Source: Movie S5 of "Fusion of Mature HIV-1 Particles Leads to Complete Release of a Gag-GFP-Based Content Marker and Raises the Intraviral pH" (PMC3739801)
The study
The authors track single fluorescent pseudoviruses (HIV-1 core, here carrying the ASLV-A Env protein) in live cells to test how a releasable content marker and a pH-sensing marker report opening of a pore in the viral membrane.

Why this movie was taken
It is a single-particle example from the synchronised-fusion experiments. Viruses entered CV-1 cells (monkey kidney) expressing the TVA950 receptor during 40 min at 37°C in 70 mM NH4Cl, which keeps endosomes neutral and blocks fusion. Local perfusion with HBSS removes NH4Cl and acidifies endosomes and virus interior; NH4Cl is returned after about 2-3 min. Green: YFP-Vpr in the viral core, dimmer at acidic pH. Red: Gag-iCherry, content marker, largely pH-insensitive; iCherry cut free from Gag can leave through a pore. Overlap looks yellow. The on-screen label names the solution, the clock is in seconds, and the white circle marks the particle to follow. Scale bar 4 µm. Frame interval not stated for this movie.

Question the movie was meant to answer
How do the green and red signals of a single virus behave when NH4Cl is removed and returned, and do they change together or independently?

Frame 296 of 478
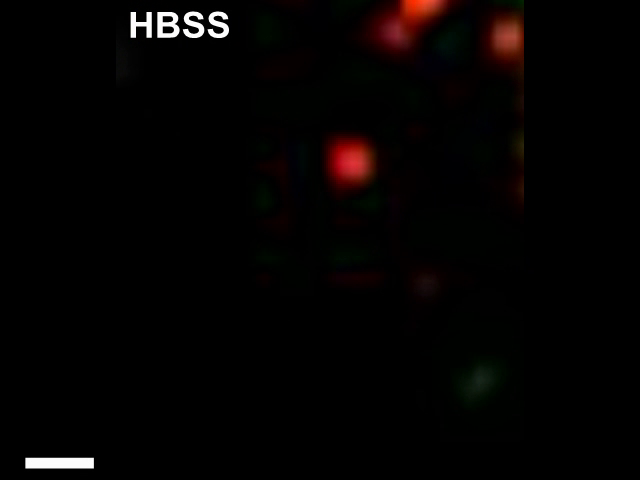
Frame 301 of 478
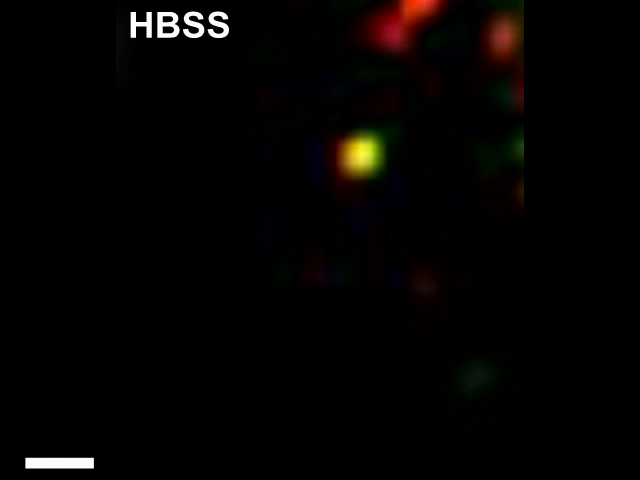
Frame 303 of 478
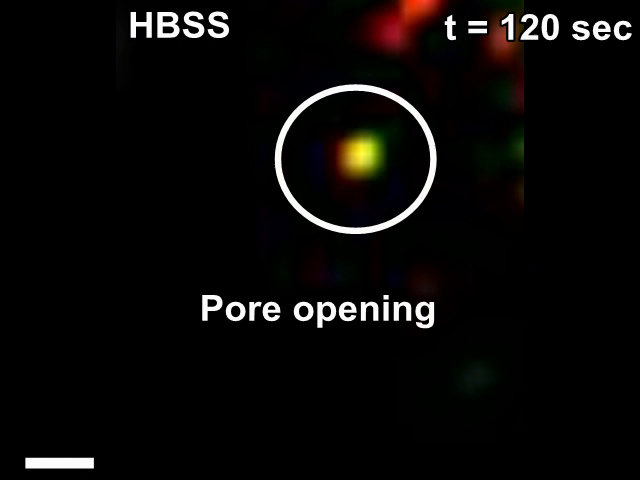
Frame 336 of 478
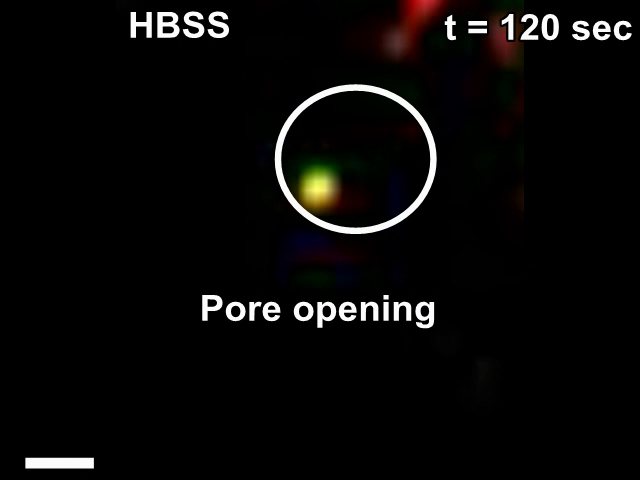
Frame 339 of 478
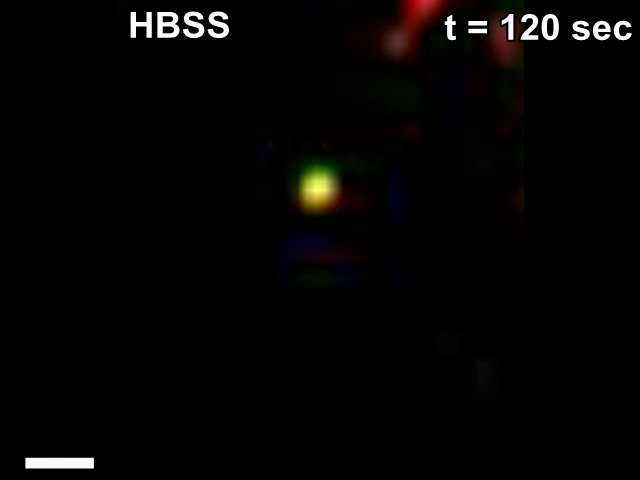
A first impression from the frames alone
Core re-neutralises abruptly while all detectable iCherry stays, up to the return of NH4Cl. In the frames, YFP-Vpr is almost lost at 296 and fully restored in the next recorded image at 301, while HBSS still runs and most of the crowd stays iCherry-dominated. iCherry does not drop then or later. The background expects acid dimming and possible pore reporting; the unusual part is long-lasting uncoupling of proton escape from content escape. Inference: a small pore that does not dilate, or iCherry that is uncleaved or trapped in the core. Leakage or rupture of this one endosome would also re-neutralise the core.

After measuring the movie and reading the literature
Virus re-neutralises suddenly but keeps its red marker
In one virus followed here, the pH-sensing green signal jumped part of the way back while unfused neighbours stayed acidic and most of the red content marker stayed, which is the event the authors made the movie to show and plot in their Figure 8.

What is not tested comes first: no fluid marker in the endosome, fusion-dead Env, or maturation measurement exists for this particle, so the cause of the event is inferred. What is seen concerns 1 of 1 tracked virus.

When ammonium chloride is washed out, viruses in endosomes acidify and their YFP dims. A virus that fuses opens to the near-neutral cytosol and brightens while unfused neighbours stay dim; mature particles lose free iCherry at the same time. The question was whether one virus recovers YFP without losing iCherry.

It does, in part. Between consecutive images (frames 296 and 301) green rises from 27 to 146, about ten times the usual variation, and red does not drop. Crowd and lower-right neighbours recover only from frame 396, so solution exchange, focus and scaling cannot explain it.

Several measurements go against the first description. Green returns to at most about half its original range, 71% of the NH4Cl level. Red falls about 23% around the event. Crowd red falls similarly, but a non-fusing particle in movie S4 keeps its red, so a small partial release remains possible. Full release is excluded: the same kind of measurement in S4 sees red fall from about 70 to 16. The retaining form is shown securely in 0 of the 4 other movies; S1, S2 and S4 lose red, and S3 failed its positive control.

The best explanation is a fusion pore in a particle whose iCherry is still tethered to uncleaved Gag, with a narrow or brief pore in a mature particle as the main alternative. Endosome rupture is a live rival. I had argued that its neutralisation would be slow; Figure S4B does not support that, because the endosome itself acidifies slowly and virus YFP recovers quickly once the endosome is neutralised.

All of this is in the paper. The movie S5 legend states it, Figure 8A,B shows and plots this particle, Figure S5 adds two, and the text gives about 10% and both explanations. Lassa pseudoviruses later showed the same uncoupling with the same explanations.

One point stays open. The authors draw the pore as closing. In this particle the green/red ratio is flat afterwards (18 images, p=0.46), and releasing particles also brighten with NH4Cl (Fig 7A,C). A persistent narrow pore and a closed one fit equally; persistent small pores are already known for this Env.

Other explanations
Endosome leakage or rupture without fusion, about 12%. I withdraw my earlier argument that the slow acidification in Fig 6E rules against it: Fig S4B shows the endosome itself acidifies slowly, and virus YFP recovers within a few samples of endosomal re-neutralisation by NH4Cl, so a fast rise does not separate rupture from fusion (NH4Cl permeates, so the comparison is imperfect). For fusion: the authors saw no YFP dequenching while NH4Cl was present, but this does not test acid-triggered rupture.

Two overlapping viruses, one fused and one not, about 4%. One compact spot moves as one; diffraction cannot exclude it.

iCherry trapped in a mature capsid, about 3%: the authors argue against it from saponin plus PF74 and Gag cleavage.

Viral membrane lysis into the endosome, <1%: the core would stay acidic and free iCherry would leave.

Focus, bleaching, scaling or splice artefact, <1%: one particle's green rises while crowd green is flat and position is continuous. Early NH4Cl arrival is excluded, since neighbours recover from 396.

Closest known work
Nearest: PMC3739801 (source; opened): the same particle, same observation, same interpretation. Nothing about the event is left as new.
PMC9410554 (opened, passages): Lassa pseudovirus YFP dequenching without mCherry loss, stalled pore or immature particle; different glycoprotein.
PMC3349758 (opened, passages): same NH4Cl arrest/release with ASLV, intraviral pH, different labels.
PMC3024281 (opened, passages): long-lived and flickering small ASLV pores, measured by NC-eGFP release.
PMC4625717 (opened, passages): YFP-Vpr/Gag-imCherry fusion; immature fusogenic particles lack releasable mCherry.

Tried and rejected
S3 automated count: 56 candidate rebounds, discarded because red did not fall in spots green by eye (green1 62 to 71), so the positive control failed.
Lower green neighbour's tracker: picked up scale bar (frames 16-36), annotation text (306-336) and the tracked virus itself (381-391); fixed regions used instead.
S5 neighbour tracking: top-mid is mobile at the crop edge, lower-right dim particle is overwritten by annotation and vanishes, top-right is contaminated by the clock label at 311-351; only 291-301 against 361 is used, as rough support.
S4 'left control' is dim and its values noisy. Tracked values at 106 and 411 are displaced after a jump.
On-screen clock not trusted: 60 images to '120 sec' but 80 to '180 sec'.
Slow-acidification argument against rupture: withdrawn.

